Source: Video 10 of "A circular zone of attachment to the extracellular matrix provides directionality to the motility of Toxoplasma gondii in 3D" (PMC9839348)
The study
The authors film Toxoplasma gondii tachyzoites, single-celled parasites, moving in three-dimensional gels. They map the forces the parasites exert on the surrounding matrix and compare wild-type parasites with parasites lacking the motor protein TgMyoA or the surface adhesin TgMIC2.

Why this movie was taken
It is part of the description of how the body and nucleus of a parasite behave during movement. No mutation or drug is mentioned for this movie; the parasite is presumably wild type (RH strain). It is in Matrigel, an extracellular matrix gel, with no host cell. Red is an Alexa546-labelled antibody against TgSAG1, the major surface protein, added before imaging. Blue is Hoechst 33342, which stains DNA and marks the nucleus. Single merged panel. Widefield fluorescence. The printed clock (hr:min:s) runs from 0:01:17.295 to 0:01:34.098; the frame interval is not stated for this movie. Scale bar 5 µm.

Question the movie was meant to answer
As the parasite moves, what happens to the shape of its body and nucleus, and where is the surface antibody label over time?

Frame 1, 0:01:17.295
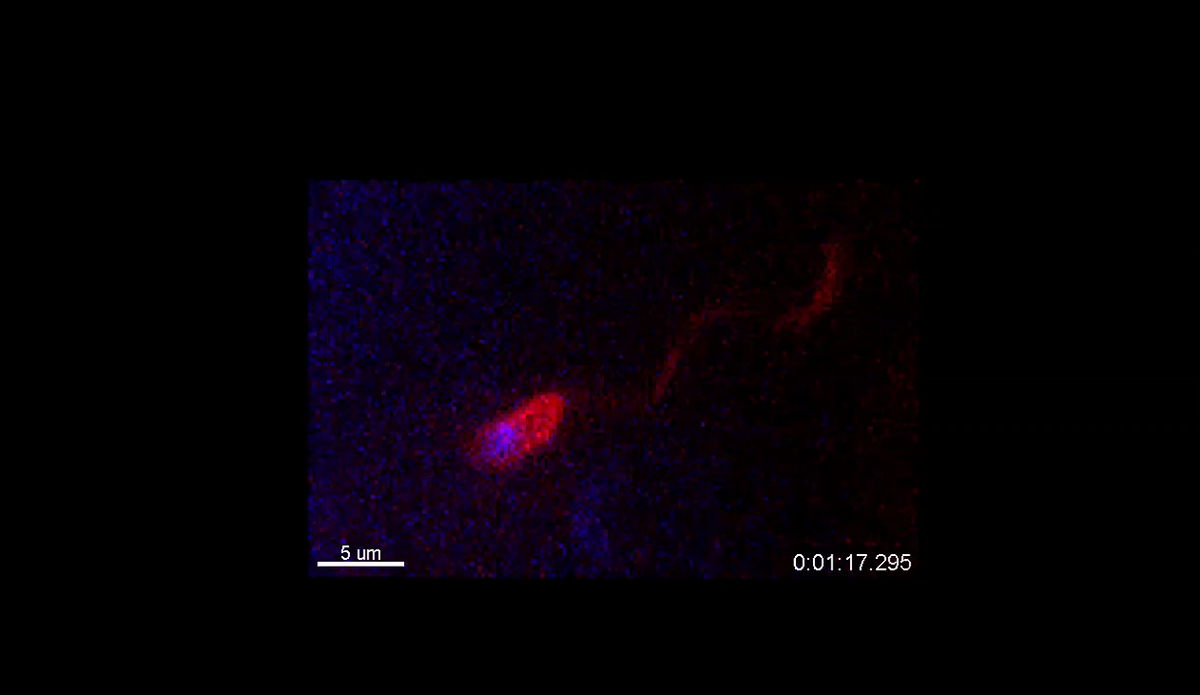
A Toxoplasma tachyzoite has already travelled through the Matrigel, leaving shed surface label behind. This crescent-shaped cell has an apical end that normally leads and a nucleus near or behind mid-body. In the standard model, TgMyoA beneath the plasma membrane drives actin filaments rearward; these couple to adhesins such as TgMIC2 that grip the matrix, so the cell slides forward without cilia or crawling protrusions. TgSAG1 is GPI-anchored and has no direct link to that motor, so antibody bound to it reports how the outer surface is carried back and shed. Hoechst reports whether the nucleus, probably the bulkiest stiff cargo, deforms as the body advances.

Here the parasite is a compact body roughly 6 µm long. TgSAG1 label is strongest at the end facing the trail and fades toward the opposite end, where the nucleus lies. If the trail marks the path taken, the bright end is posterior, and label has probably been swept rearward; the true front may extend beyond what the dim label shows. The trail's sinuous course fits the corkscrew paths and TgSAG1 trails known from tachyzoites in Matrigel (PMC3906025). Its brightness is uneven, but very faint label still bridges the stretch next to the cell, so shedding there was weak or out of focus rather than absent. No body constriction is evident, and one frame cannot show whether the cell is moving or paused.

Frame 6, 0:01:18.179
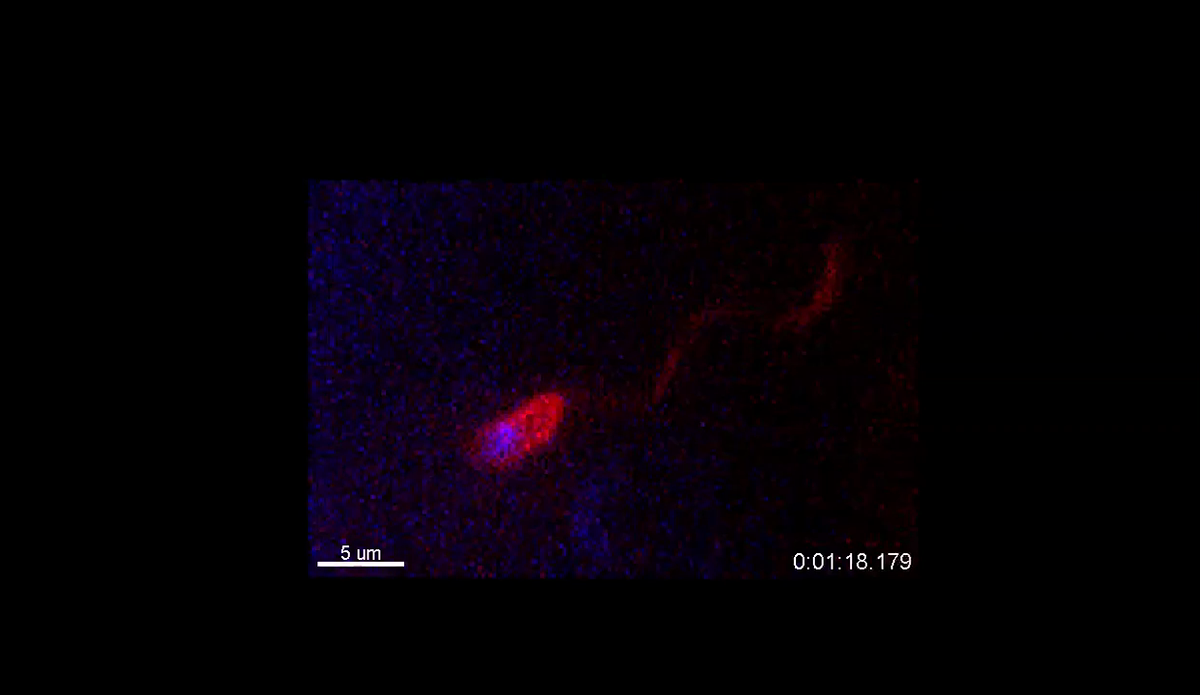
The parasite gives no evidence of movement or rest in this 0.9 s step. Its outline, the nucleus and the posterior-biased TgSAG1 label all keep their places, but even the background grain is identical, so this is the first exposure held on screen under a new clock reading and not a pause.

The stillness therefore says nothing about whether the motor is engaged. Tachyzoites in Matrigel average about 0.6 µm/s and reach about 2 µm/s in bursts, with temporary pauses (PMC3906025), so a cell gliding at the usual rate should shift by about half a micrometre per clock step once the picture refreshes. The rear accumulation of TgSAG1 label remains the product of earlier transport, and the nucleus shows no sign of being squeezed.

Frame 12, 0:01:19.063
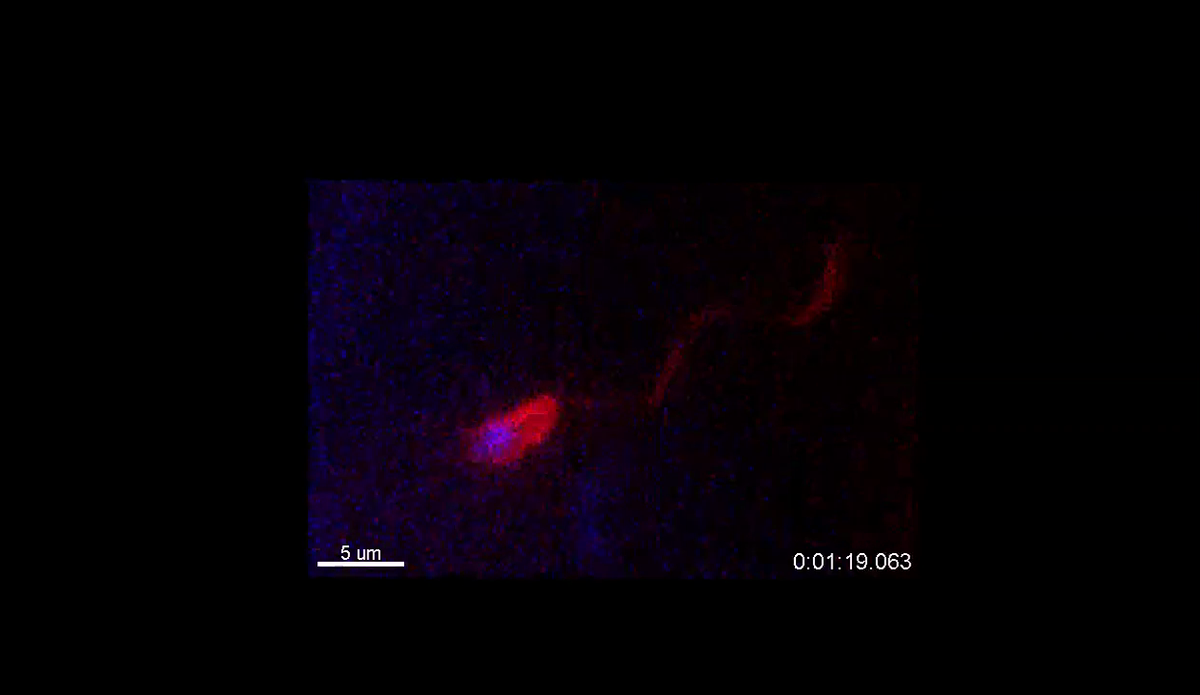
The tachyzoite is now advancing through the Matrigel, slowly and with its nuclear end leading. The nucleus shifts about 0.4 µm and the labelled rear about 0.5 µm away from the trail. Because the previous clock reading carried a held picture, this advance took about 1.8 s, or roughly 0.2-0.3 µm/s, slow for a tachyzoite in this kind of gel. The older trail stays essentially in place, so the cell is moving relative to the gel rather than the whole field drifting. This direction supports the earlier reading that the TgSAG1-rich end is posterior.

The motor probably has productive traction, with actin-coupled adhesins holding the matrix as the body slides past. The rear comes slightly closer to the nucleus as the body's long axis swings by about 5°, so the cell is turning a little as it glides; the nucleus shows no clear squeezing. TgSAG1 label remains concentrated posteriorly, with only a faint link to the trail, so one small step cannot reveal fresh rearward transport or shedding.

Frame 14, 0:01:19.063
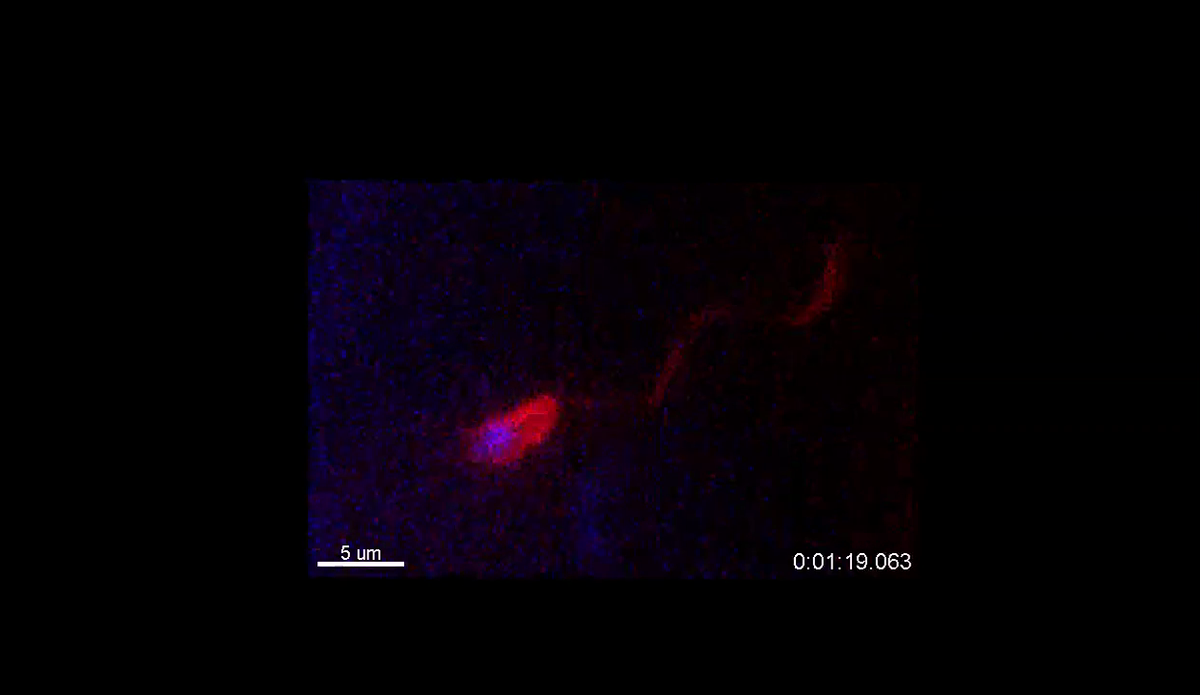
The parasite shows no new behaviour here because no biological time has passed. The clock still reads 0:01:19.063, and the tachyzoite, its nucleus and the shed TgSAG1 trail all match the previous view, so this is the same exposure held on screen. It says nothing about whether the motor has stalled or the adhesins have lost their grip, and it should not be counted as a pause.

The slow rate of the last step, 0.2-0.3 µm/s, therefore still rests on a single displacement. The parasite could be just starting a bout of gliding or moving partly along the viewing axis; later exposures are needed to tell.

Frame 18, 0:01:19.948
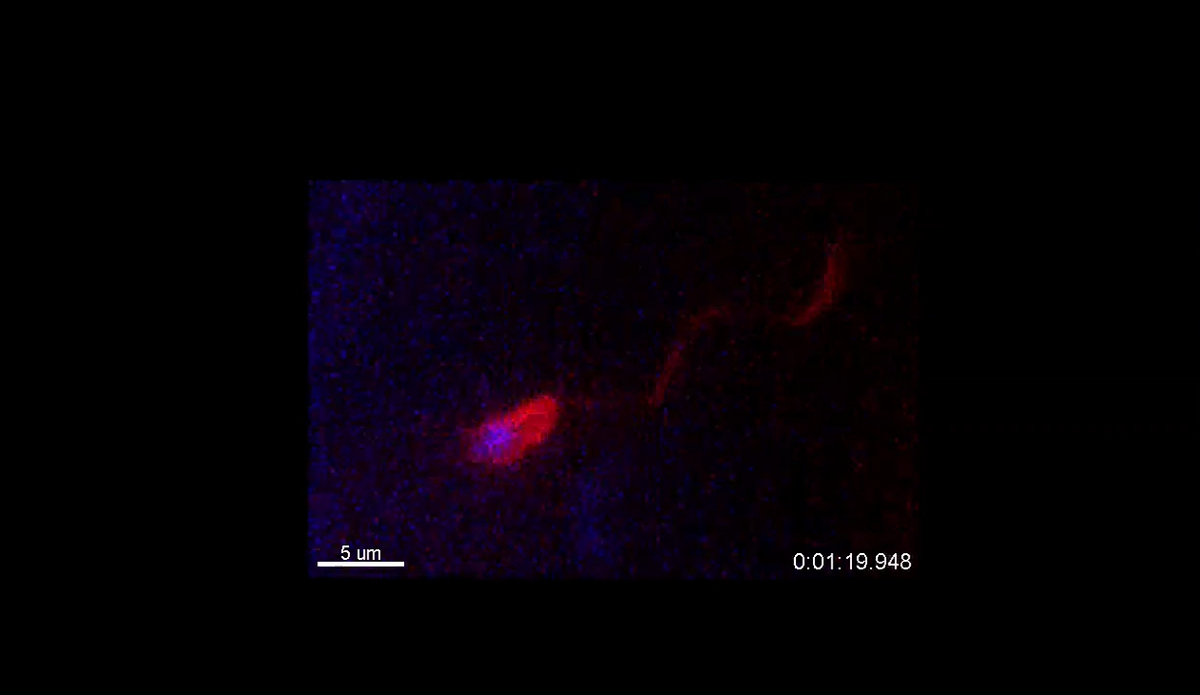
The parasite gives no evidence of movement or rest over this 0.9 s clock step. Its labelled rear, its nucleus and the gap to the shed TgSAG1 trail are all unchanged, and the background grain is also nearly identical, so the last exposure has been carried over under a new clock reading. A stalled motor or a loss of adhesin grip cannot be read from it.

Slow, continuous gliding at the rate of the last real step remains possible. No new TgSAG1 label is seen moving rearward or being left in the gel, and the unchanged nucleus is not a second observation that it is unsqueezed. The strong posterior label still reflects earlier transport.

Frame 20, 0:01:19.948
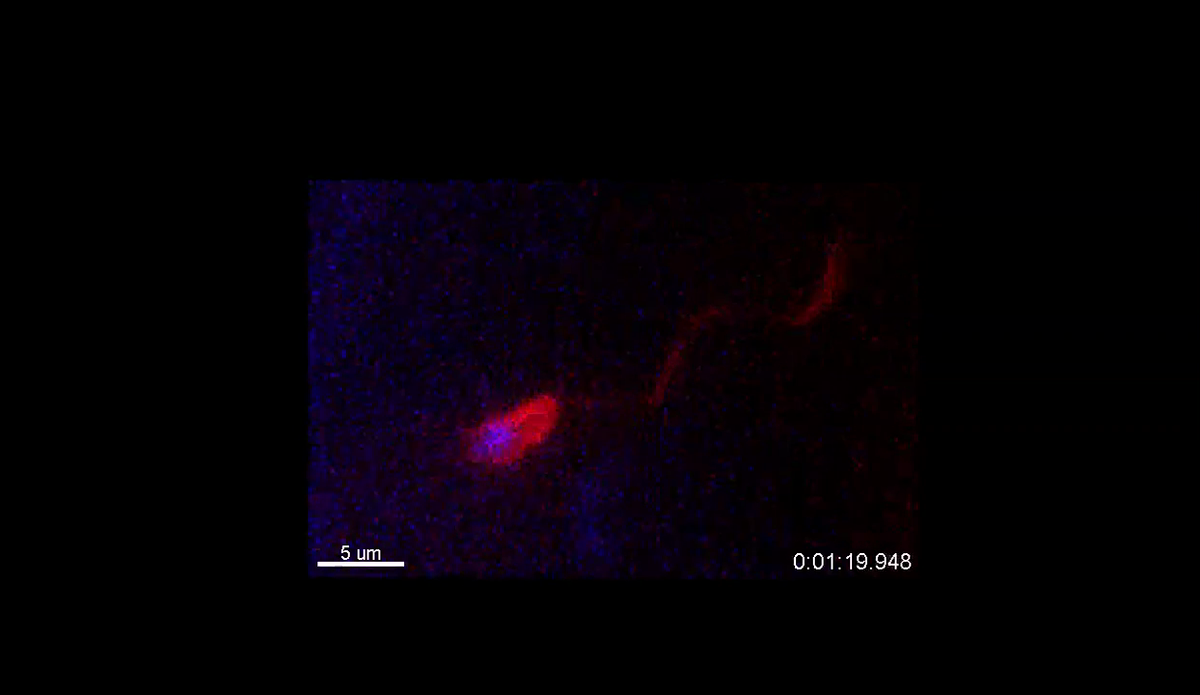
The tachyzoite gives no new evidence of movement or rest here, because the clock still reads 0:01:19.948 and this is the same moment held on screen. Its nucleus, its TgSAG1-rich posterior and the shed trail all keep their places, and the slight change in how the nuclear signal blends with the surface label is no more than image noise, so it should not be read as the nucleus being reshaped.

The next real displacement should show whether the slow advance is sustained. It would also show whether the nucleus keeps pace with the rear and whether new label is left in the gap between the cell and the older trail.

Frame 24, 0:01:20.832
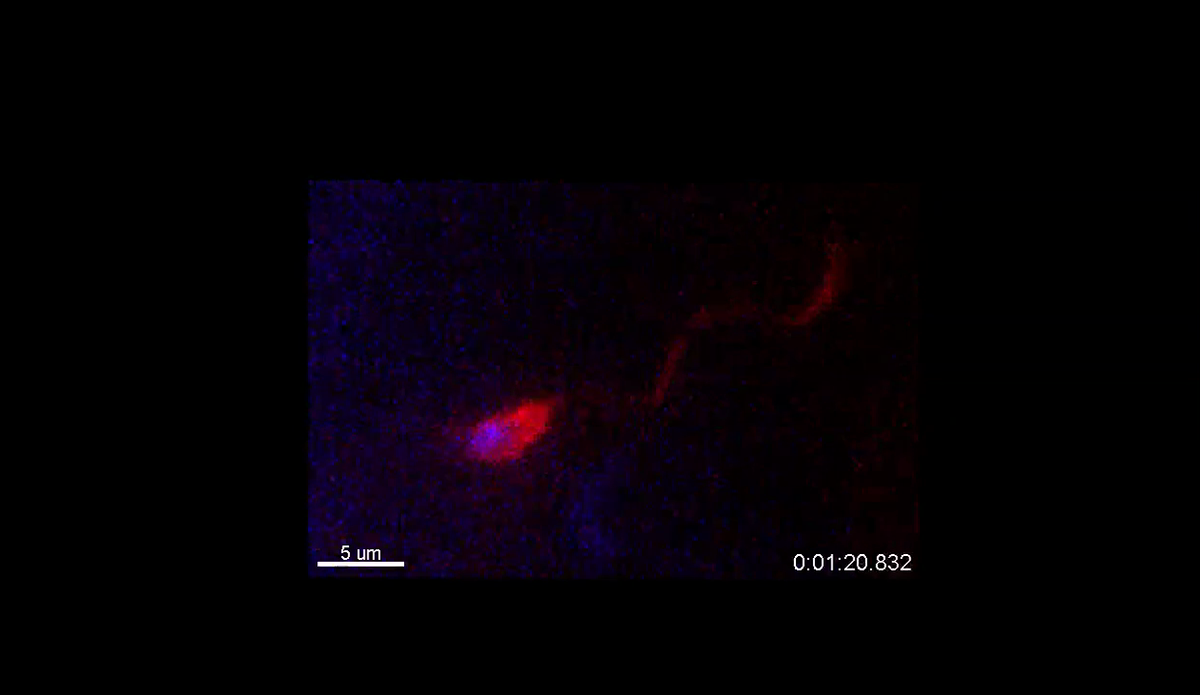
The tachyzoite advances again, nuclear end first: the nucleus moves about 0.5 µm and the labelled rear somewhat more, while the older trail stays put in the gel. Two similar steps, each between exposures about 1.8 s apart, give slow and fairly steady gliding at about 0.2-0.4 µm/s. The body is also turning: its long axis has swung about 13° since the start, so the rear is being brought round into line behind the nuclear end.

The rear, blunt before, now tapers into a faint point of TgSAG1 label aimed toward the trail. Antibody-bound surface material is probably being drawn off the posterior end as the body slides forward, but a slight roll or focus change of the turning, curved cell could look the same. The posterior stays richly labelled, so any loss in this step is small. The rear has come about 0.4 µm closer to the nucleus since the start, and the nucleus shows no clear constriction.

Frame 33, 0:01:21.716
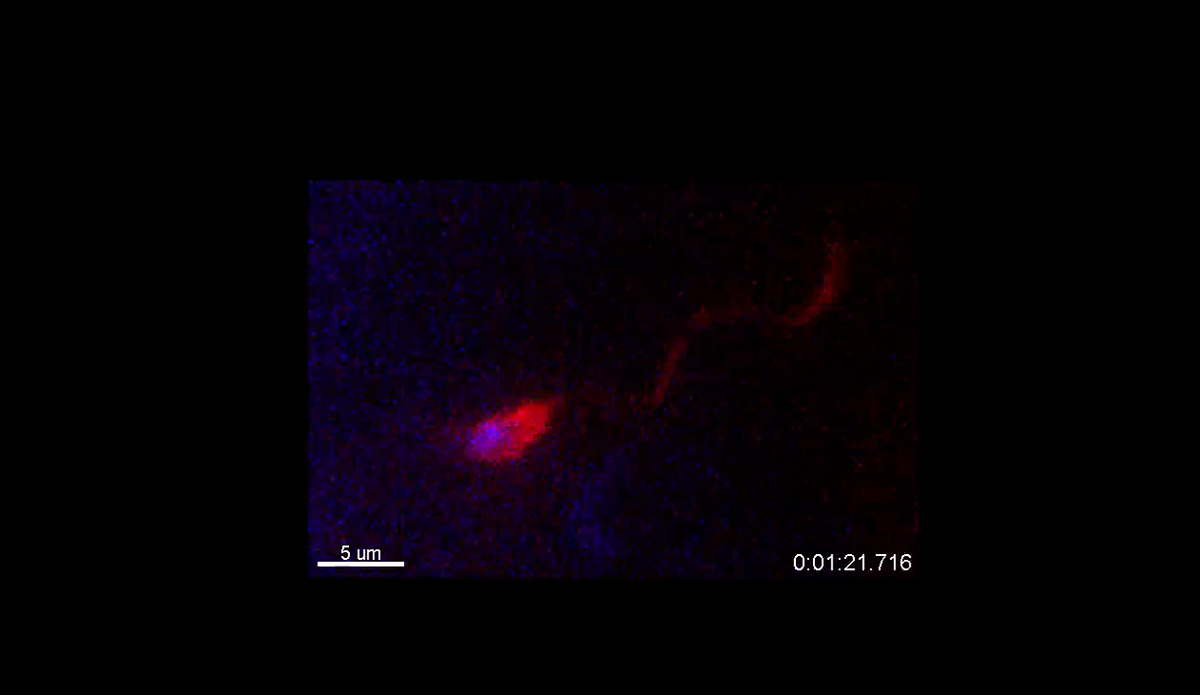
The tachyzoite gives no new evidence of movement or rest over this 0.9 s clock step: the nucleus, the TgSAG1-rich posterior and the gap to the older trail all keep their places, and so does the background grain. The last exposure has again been carried over, so neither a slipping motor nor a pause can be inferred, and slow gliding probably continues unseen.

The tapered posterior point persists, but this is not independent evidence that surface material is being drawn off the rear, and a slight roll of the curved cell remains possible. Likewise, the unchanged nucleus is not a second sign that the matrix is leaving it unsqueezed.

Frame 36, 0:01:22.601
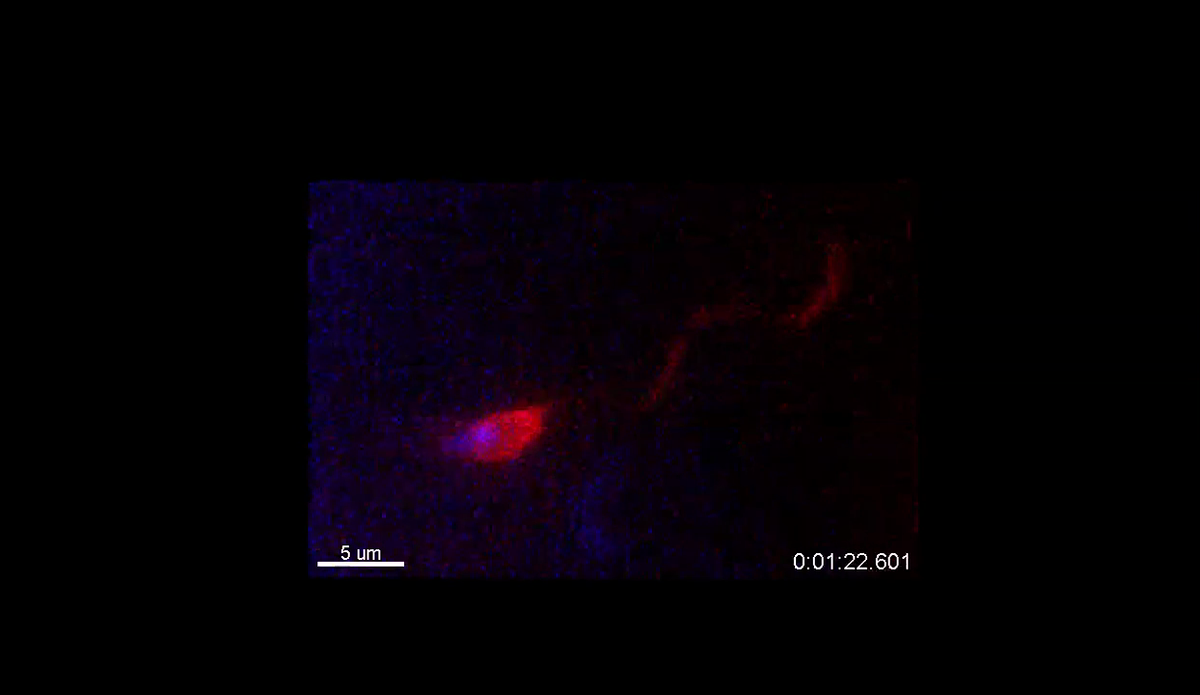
The nucleus is being drawn out along the direction of travel as the tachyzoite advances. A dim, narrow extension of Hoechst signal reaches roughly 1 µm ahead of where the nuclear front was, while the nucleus's centre and the labelled rear move only about 0.5 µm. At half brightness the nucleus is now about 2.3 by 1.0 µm, longer and narrower than the 1.8-2.0 by 1.2-1.5 µm seen until now, the first sign of nuclear deformation. The leading part is probably entering a narrow passage, either a small pore in the Matrigel or a ring where the motor-driven surface grips the matrix, with the bulkier part still behind. The body has also swung further, by about 20° since the start, so focus change or a roll could expose more of the nucleus; a constriction is not yet established.

The extension carries little TgSAG1 label, whereas the broad rear stays bright, so labelled surface remains behind the narrowed part of the nucleus. The faint posterior point persists, but no clear new trail fills the gap.

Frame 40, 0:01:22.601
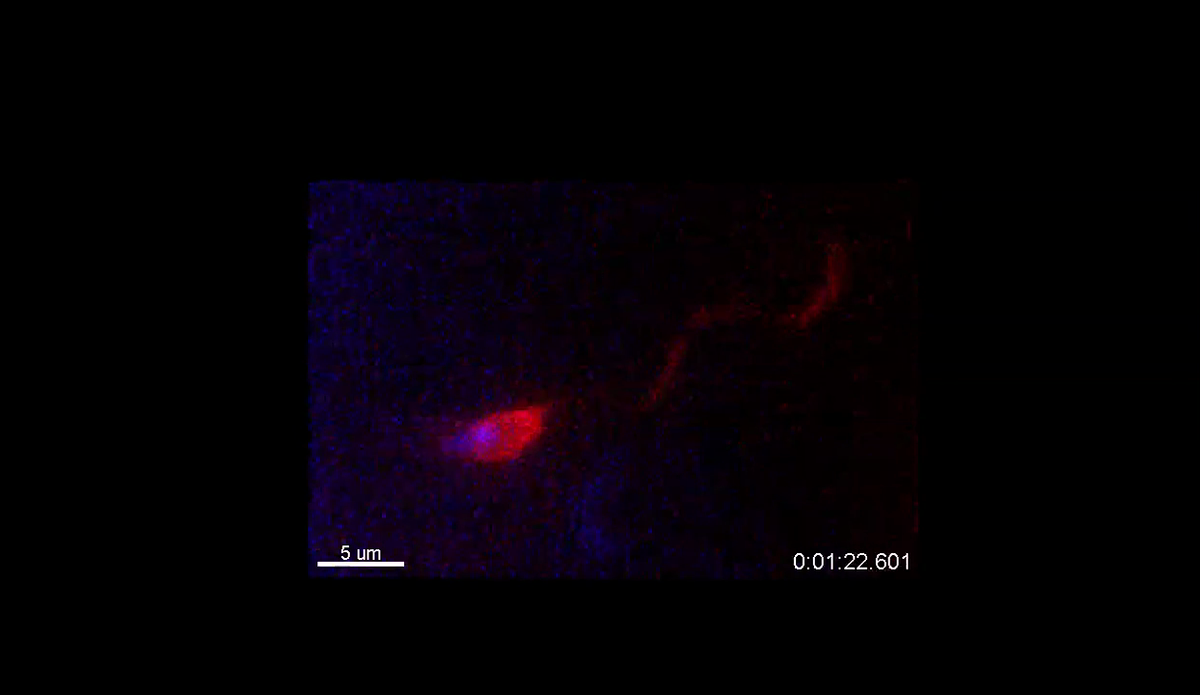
The tachyzoite gives no new evidence of movement or rest, because the clock still reads 0:01:22.601 and this is the same moment held on screen. The nucleus, its dim forward extension, the TgSAG1-rich posterior and the older trail all keep their places and shapes.

The persistence of the nuclear extension is therefore not a second observation of it, and nuclear squeezing remains a hint from one exposure. The next real advance should be more telling. If the nucleus is passing through a narrow point fixed in the matrix, the narrowing should stay put in the gel while bright Hoechst signal moves from behind it to in front. If the curved cell has only rolled or changed focus, the extension should travel along with the body or fade. The faint posterior point likewise says nothing new about whether surface label is being shed.

